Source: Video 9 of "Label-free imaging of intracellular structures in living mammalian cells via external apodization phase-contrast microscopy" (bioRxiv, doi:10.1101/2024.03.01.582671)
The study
The authors use external apodization phase-contrast (ExAPC) microscopy, in which an apodized phase plate sits outside the objective to reduce halos, to film structures inside living mammalian cells without labels, and test what it can show of condensates, lipid droplets and mitochondria.

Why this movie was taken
It is part of the section on mitochondrial dynamics under normal culture, with no drug or genetic manipulation used to provoke changes. It is a close-up of part of a live human hepatocellular carcinoma Hep3B cell. There is no fluorescent marker: grey levels come from phase shifts of light passing through the cell, so every structure that shifts phase appears at once, not only mitochondria. Single panel, greyscale, 100x oil objective, 37°C. One frame per second, 202 frames; the printed clock (h:mm:ss.ms) runs from 0:00:00.000 to 0:03:21.013. Scale bar (bottom right) 1 µm.

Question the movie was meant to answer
Do individual mitochondria change in shape, length or connection to one another over these few minutes, and if so, where along them and when?

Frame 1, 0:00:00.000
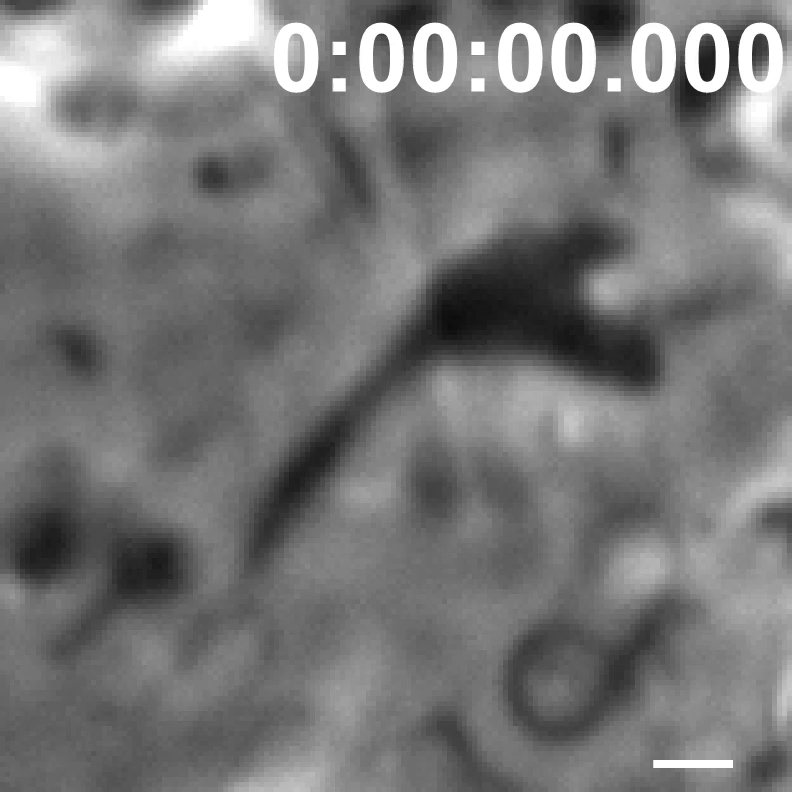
The field is a few micrometres of cytoplasm in a Hep3B liver cancer cell, where mitochondria share space with vesicles, granules and probably lipid droplets. Mitochondria shift phase because their protein-rich matrix and folded inner membranes are denser than cytosol; with no label, I identify them by shape alone. In mammalian cells generally, motors pull them along microtubules, mitofusins and OPA1 fuse their membranes, and DRP1, often at ER contacts, constricts and divides them. The movie asks whether such remodelling occurs in an unprovoked cell within about three minutes.

At the start, the dominant organelle is probably one mitochondrion with a swollen, dense body nearly 3 µm long. It forks into two blunt arms around a pale pocket, and its other end draws out into a tail about 4 µm long. The tail narrows near the body and thickens again further out, so matrix is unevenly distributed along it; a narrowing alone does not show that division is under way. A fainter thread lies near the forked end, but whether it is connected is unresolved. Nearby, a ring about 1.4 µm across with a straight extension may be a looped mitochondrion, or a vesicle touching one. Compact round bodies elsewhere could be granules or short mitochondria seen end-on.

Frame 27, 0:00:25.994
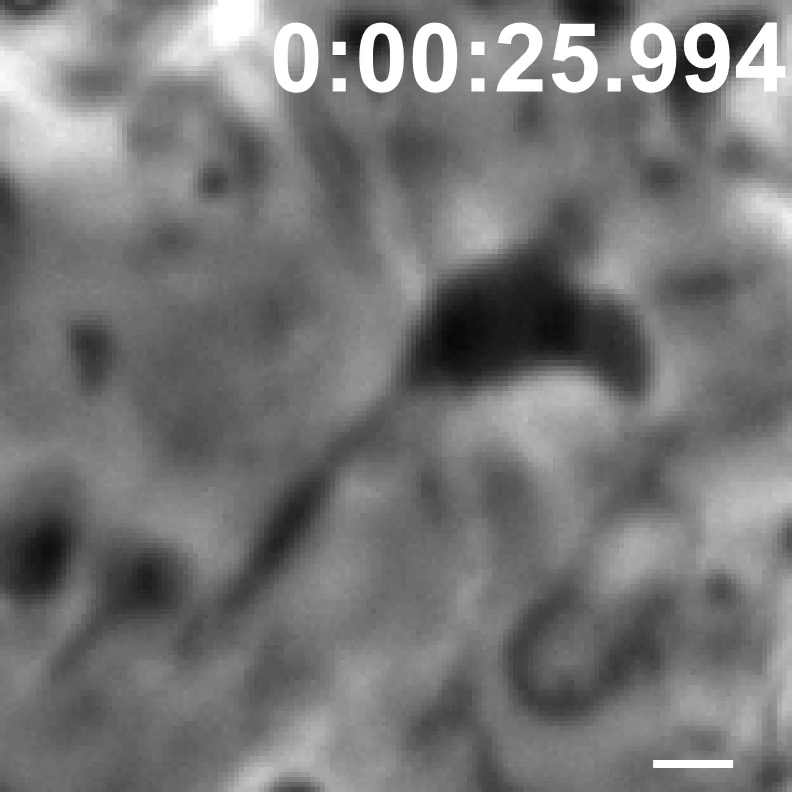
The mitochondrion is redistributing its contents, and its neck comes close to vanishing. Its tail reaches about 0.9 µm further from the body, mostly in the first 13 s, and the thick stretch of tail shifts the same way. Meanwhile the body's tail end becomes a blunter shoulder. At about 18–20 s the neck fades into the background right beside the body, leaving a small pale gap, then a faint strand returns and persists at 26 s. A motor pulling the tail along a microtubule, with matrix drawn into the two thicker regions, would probably produce this. A faint streak already lay beyond the tip, so some of the lengthening could be tail tilting into focus. Because the strand reappears so soon, a neck too thin or too defocused to resolve is likelier than division, and DRP1 involvement cannot be judged.

At the forked end, one arm shrinks to a faint stub while the other bends downward, so the fork is remodelled too. The nearby thread now sits clear of both arms, weakening the case for a connection. The ring's wall gapes on one side at about 13 s, nearly closes by 23–25 s and gapes again at 26 s, which could be a curled mitochondrial tubule or part of a vesicle leaving focus.

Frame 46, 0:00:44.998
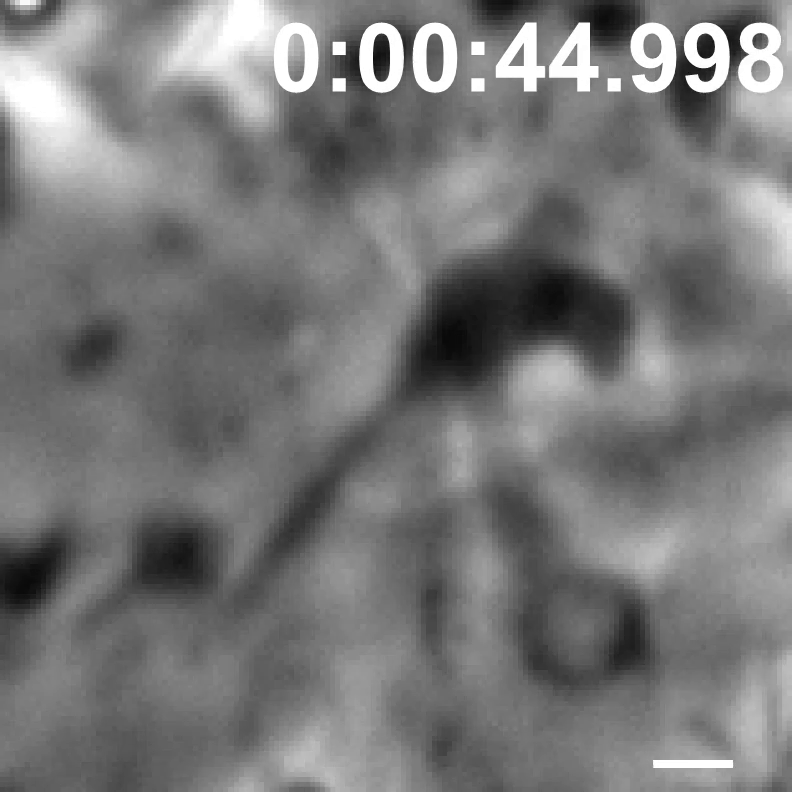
The mitochondrion partly reverses its earlier reshaping. Its neck regains density by about 30 s, so the thinning seen earlier did not lead to division, although it pales again toward 45 s. The tail holds its reach until about 42 s, then its visible tip pulls back roughly 0.6 µm by 45 s while the thick stretch becomes paler, as if matrix were spreading out. A dense round body beside the tip jumps in the same direction in those last seconds, while the swollen body stays nearly in place, suggesting a shared local pull or cytoplasmic flow, although some tip loss could be defocus. The bent arm curls further in, deepening the pocket.

The ring stays open on one side until its wall closes at about 37–38 s, so the gap may have been defocus and no longer clearly favours a curled tubule. Its old extension fades, and a thick tubule on the side facing the mitochondrion now meets it. A compact granule darkens beside the ring around 29–31 s, touches its wall from about 34 to 38 s, then separates by 40–43 s. It is lost at 44 s, when a dense wedge stands out on the wall. The granule may have docked there, but membrane fusion is not shown.

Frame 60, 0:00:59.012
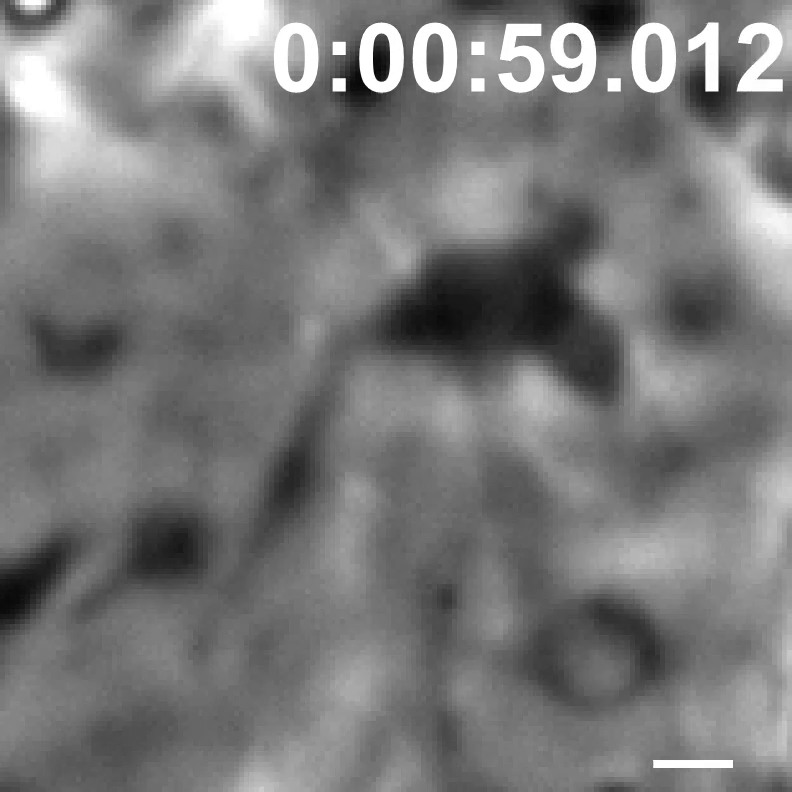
The mitochondrion is beading and pivoting while still in one piece. From about 50 s, matrix gathers into a compact swelling partway along the tail and the neck pales again, so the evening-out seen at 45 s did not last. Between about 54 and 59 s, the tail's junction with the body shifts roughly 0.7 µm and the tail swings steeper, with a bend at the neck. A sideways pull on the junction, from motors or the cytoskeleton, would probably do this. A faint neck still bridges the parts, so division is not shown.

The stub arm darkens again from about 54 s as the bent arm straightens, restoring the fork; the stub had probably tilted out of focus rather than been absorbed.

The ring stays closed but shifts slightly away as its adjoining tubule fades, and the granule on its wall is no longer distinct, leaving fusion unproven. Far from the body, a compact granule becomes a curved rod about 1 µm long, perhaps a short mitochondrion tilting into focus.

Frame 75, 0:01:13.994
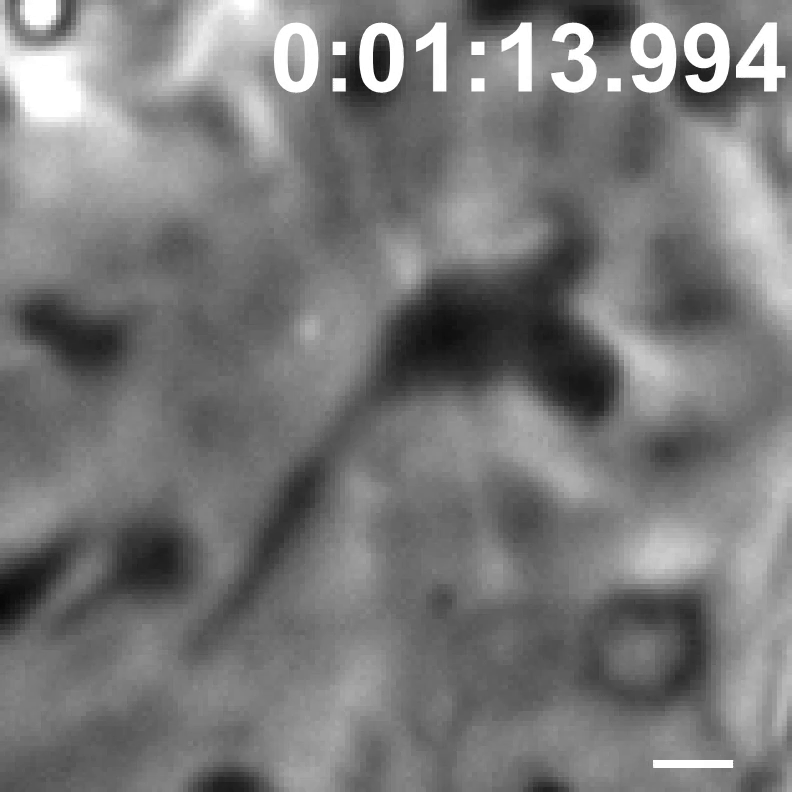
The mitochondrion's tail is pulled straight and its matrix evens out again, so the beading at 59 s was reversible and did not lead to division. By 62 s the bend at the neck is nearly gone and the visible tip lies about 1 µm further out; it then largely holds. The compact swelling spreads into a long, gentle thickening, and the body tapers into the neck. Tension along a microtubule would probably do this, although a faint trace beyond the tip at 59 s means some of the gain may be refocusing. The neck briefly pales and steepens around 69 s, then recovers, so the tail is still swinging.

At the fork, one arm becomes thinner and paler while the other ends as a dense, blunt lobe, still attached.

The ring drifts about 0.6 µm further away, its size nearly unchanged. A faint curved thread reaches it around 72 s but fades by 74 s, so a lasting connection is unproven. The distant rod straightens and stays visible, consistent with a short mitochondrion.

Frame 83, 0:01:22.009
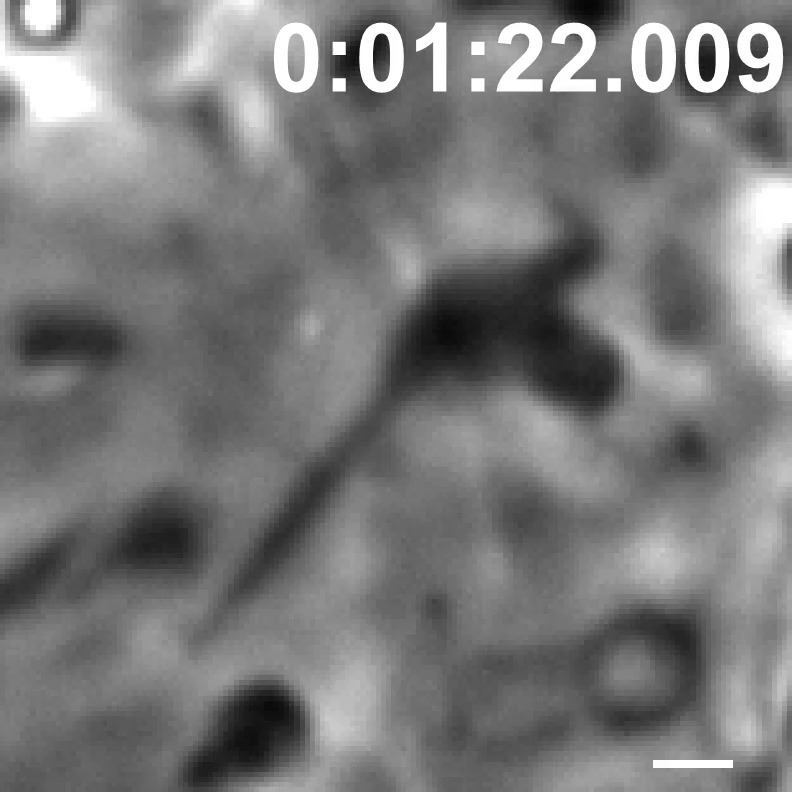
The mitochondrion holds its overall form for these eight seconds, so its remodelling is intermittent. The tail keeps its length and stays straight while its local thickening spreads into a smoother taper, probably as matrix evens out under sustained tension. The thin arm darkens and hooks outward, again reversing its earlier paling, and both arms remain attached. No division or fusion is visible.

Transport is clearer nearby. From about 77 to 82 s, a dense round body beyond the tail tip advances about 1 µm into view, trailing a smaller, tapered lobe. Roughly 0.2–0.3 µm/s fits motor-driven movement along a microtubule, although flow could contribute; it could be a short mitochondrion, a small lipid droplet with a partner or another dense organelle, and it does not touch the tail.

The ring shows two faint, roughly parallel edges extending from one side, clear from about 78 s. It may therefore be the rounded part of a larger membrane-bound compartment, which weakens the looped-mitochondrion reading, though overlapping threads could look the same.

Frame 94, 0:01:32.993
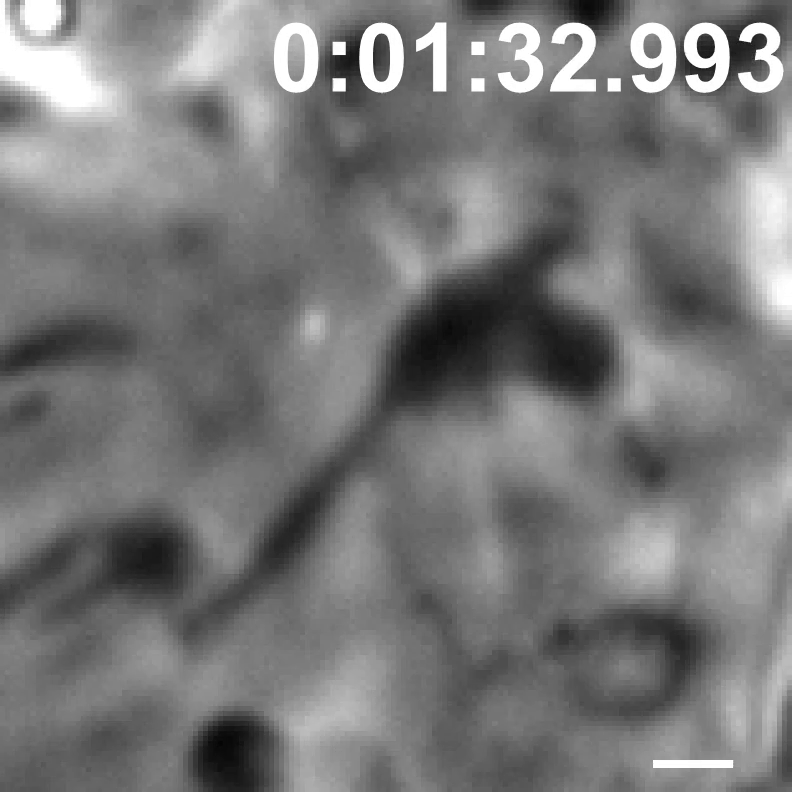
The mitochondrion keeps bending and shifting its contents without dividing. The body arches, its blunt lobe curling so that its underside turns concave, while the thin arm straightens and loses its hook. The smooth taper of the tail gives way by 93 s to a thicker middle stretch and a slight bend nearer the tip. The neck remains continuous, so this probably reflects eased tension and another reversible matrix shift.

The clearest transport is by a compact granule that comes into clear view near the ring at about 88 s, travels roughly 1.3 µm along its side in five seconds, then slows and fades at its edge. Such directed speed suggests a motor on a microtubule. The ring becomes oval toward the granule as its parallel extension fades; contact may deform it, but fusion is not shown.

The dense body beyond the tail tip backs away about 0.6 µm from 85 s, which fits bidirectional transport. Its smaller lobe swings toward the edge of view, leaving only a stalk at 86 s, so the body has probably turned rather than lost that part.

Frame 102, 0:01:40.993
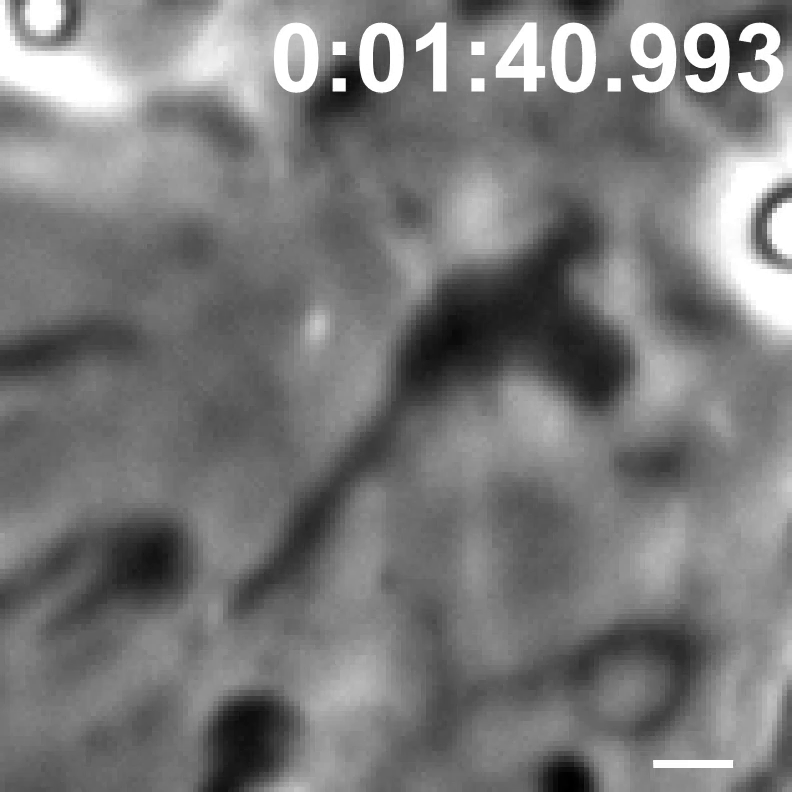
The mitochondrion shortens on its tail side without dividing. Its visible tip draws back about 0.7 µm, mostly by 96 s, while the body shifts only about 0.2 µm the same way. The thick middle stretch smooths into an even taper by about 98 s, so matrix has probably spread back along the tail as pull on the tip eased, although some tip loss could be defocus. The thin arm thickens into a blunt knob, still attached.

The granule darkens again against the ring's edge at 95 s, lies about 1 µm further on at 96 s and moves off by 98 s. A single granule could account for these steps, so its contact with the ring was probably transient and fusion did not follow. The ring becomes rounder, and its stalk-like extension comes and goes, so its continuity remains unresolved.

The dense body beyond the tail tip advances again by about 0.35 µm, and its smaller lobe comes back into view from about 97 s. That recurrence suggests a two-lobed or paired structure that swivels as it moves. A strongly refractile sphere, probably a lipid droplet, enters beside the forked end from about 97 s.

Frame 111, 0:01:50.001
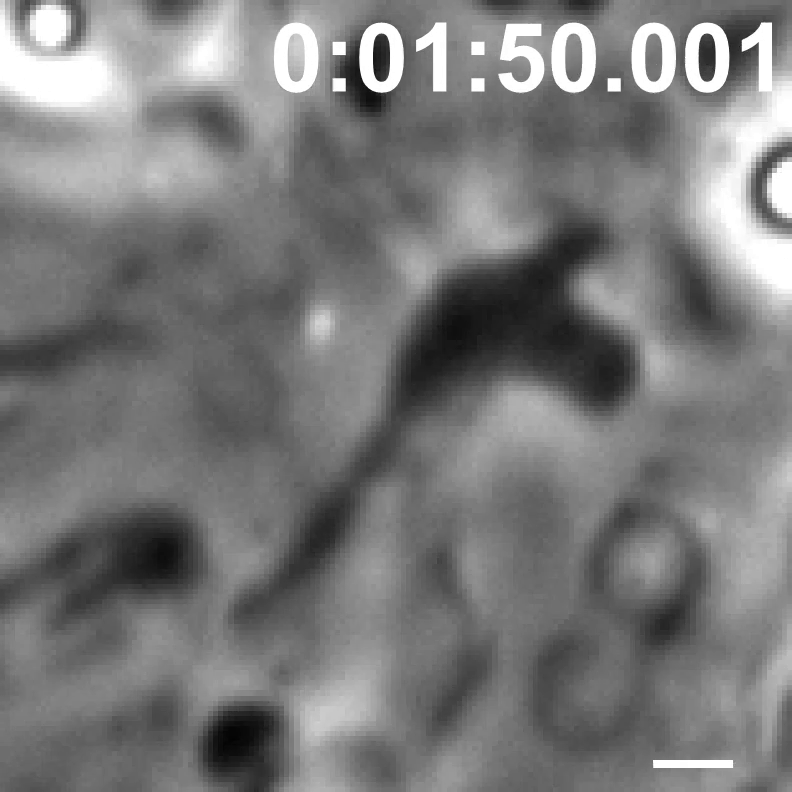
The main change is in the vesicular traffic beside the mitochondrion. A ring leaves its old position after 103 s, and by 104 s a similar ring lies about 1.2 µm nearer the forked end. One vesicle pulled by motors could do this, but a pale patch already marked the new site and a second, fainter ring appears close to the old one at 108–110 s. These are therefore probably two round, membrane-bound compartments, at least one of which moved through focus. The nearer ring stretches around 106 s, then rounds up with a dense spot on its wall. Two separate rings make the single looped mitochondrion proposed earlier less likely. A thin thread near the former stalk remains without the ring, suggesting that stalk was partly overlap.

The mitochondrion stays in one piece and its remodelling nearly pauses. Its tail keeps its reach, the thickening midway along it hardly changes, and the neck is as dense as before, so matrix is not measurably redistributed in these nine seconds. The knobbed arm narrows and angles outward. The probable lipid droplet drifts about 0.5 µm, without evident mitochondrial contact.

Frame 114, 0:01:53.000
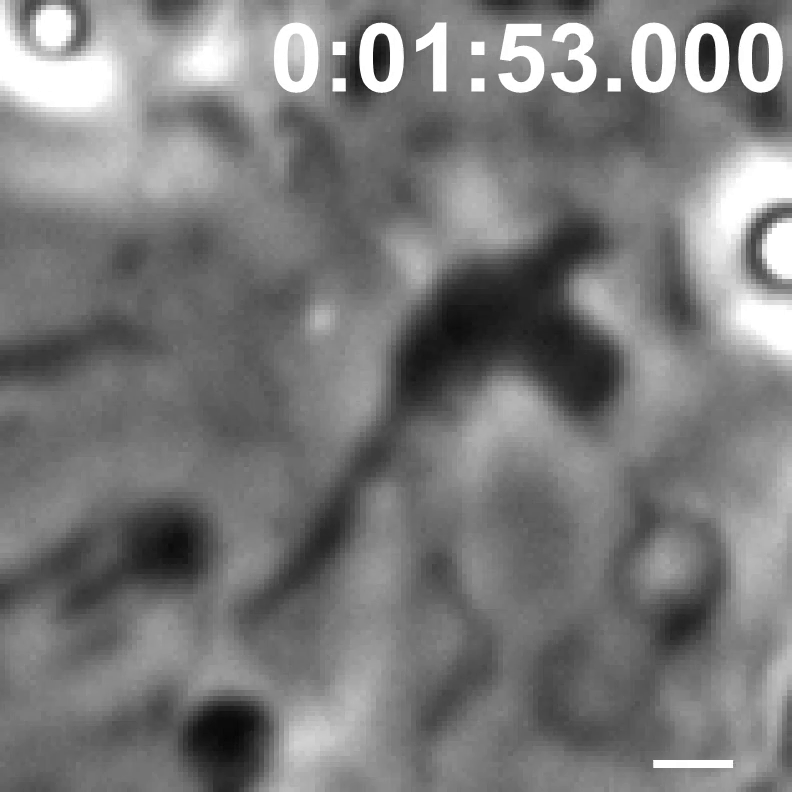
The probable lipid droplet makes the clearest move. It barely shifts until 112 s, then jumps about 0.8 µm along the side of the forked end within the last second. A burst this short after a near-pause fits a motor engaging on a microtubule, although a local cytoskeletal pull could also do it. The slender dense thread between droplet and mitochondrion swings upright and closer to the fork in the same second. The droplet may have pushed it, but the droplet's halo blurs that edge; droplet-mitochondrion contact is not shown.

The mitochondrion stays in one piece. Its blunt lobe curls slightly inward, deepening the hollow beneath the body. The thick middle of its tail and its continuous neck barely change, so the movement at the fork is not matched by a matrix shift in the tail.

The nearer ring drifts about 0.3 µm away from its fainter neighbour, and the dense spot travels with its wall. This suggests a tethered granule or wall thickening rather than chance overlap, and favours two separate compartments.

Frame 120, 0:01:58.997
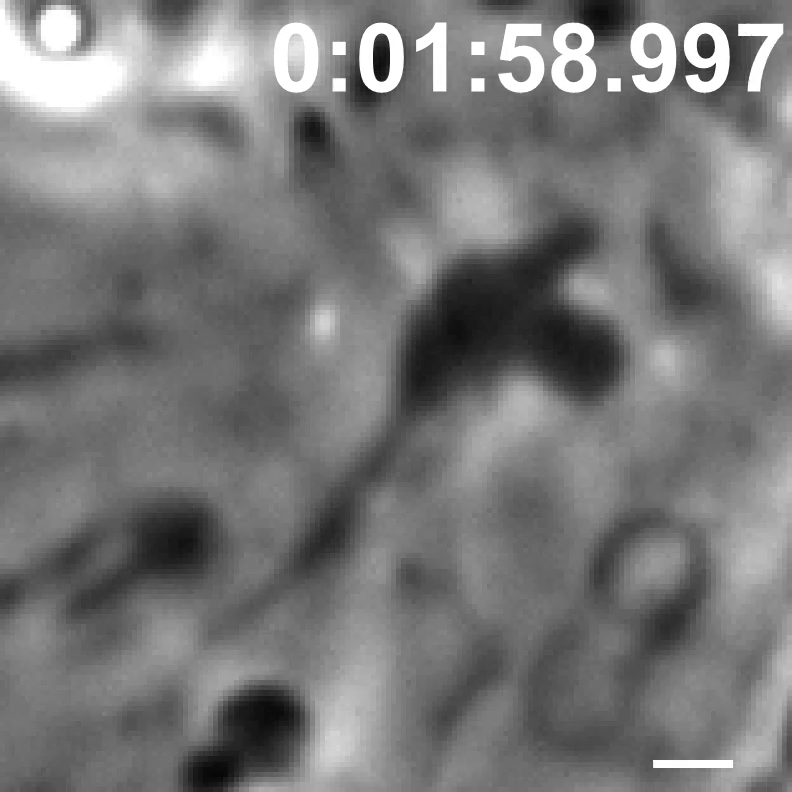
The mitochondrion again draws its tail out while staying in one piece. Its faint tip reaches about 0.5 µm further, the neck thins, and matrix gathers into a fusiform swelling midway along the tail. This is probably another reversible beading episode under tension, although some of the lengthening could be refocusing. The blunt lobe becomes rounder, and both arms remain attached.

The probable lipid droplet moves out of view by about 118 s. As it leaves, the thread beside the fork tilts, its lower end leaning toward the vacated space. That modestly supports the droplet having displaced it, but loss of the droplet's halo also exposes more of that edge.

The dense round body beyond the tail tip creeps about 0.5 µm, and by 119 s its smaller lobe is back in view as a distinct second sphere on a stalk. The pair is therefore probably one jointed structure; neither division nor fusion is shown. A separate, two-pronged dense body on the other side of the tail lunges about 0.6 µm by 115 s, then falls back about 0.5 µm by 117 s, another sign of bidirectional pulling.

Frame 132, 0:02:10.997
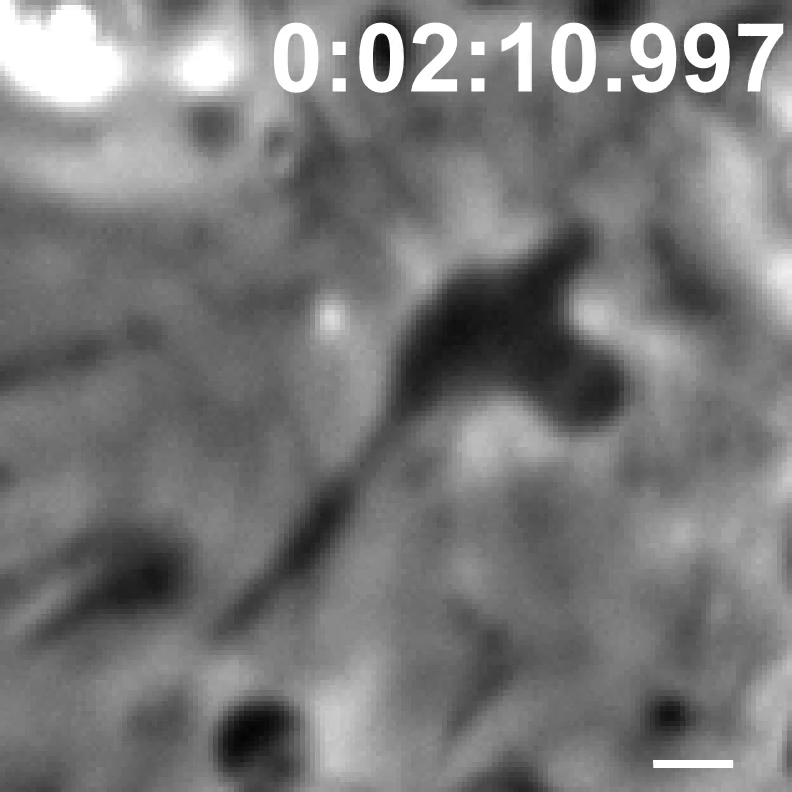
The ring-shaped compartment is probably being transported. The nearer ring barely moves until 122 s. At 123 s a single ring sits about 1.3 µm away, then travels roughly 0.4 µm/s and leaves view by 129 s. Its final run fits motor-driven transport, but the first jump is ambiguous: the new position matches the fainter ring's, so one ring may have defocused as the other sharpened. The dense wall spot trails the ring at 122 s and is lost at 123 s, and a compact granule is distinct nearby from 124 s and stays as the ring leaves. If it is the same object, it was a detachable granule, not the wall thickening suggested earlier.

The mitochondrion stays whole. Its blunt lobe bends away from the other arm by 121 s, then retracts slightly into a rounded knob, still broadly joined. The tail's midway swelling persists while the outer tail darkens, with little change in reach.

The two-pronged body backs off about 0.6 µm. The smaller sphere of the pair swings out of view while the larger retreats about 0.3–0.4 µm, keeping a stalk at its edge, so the two need not have separated.

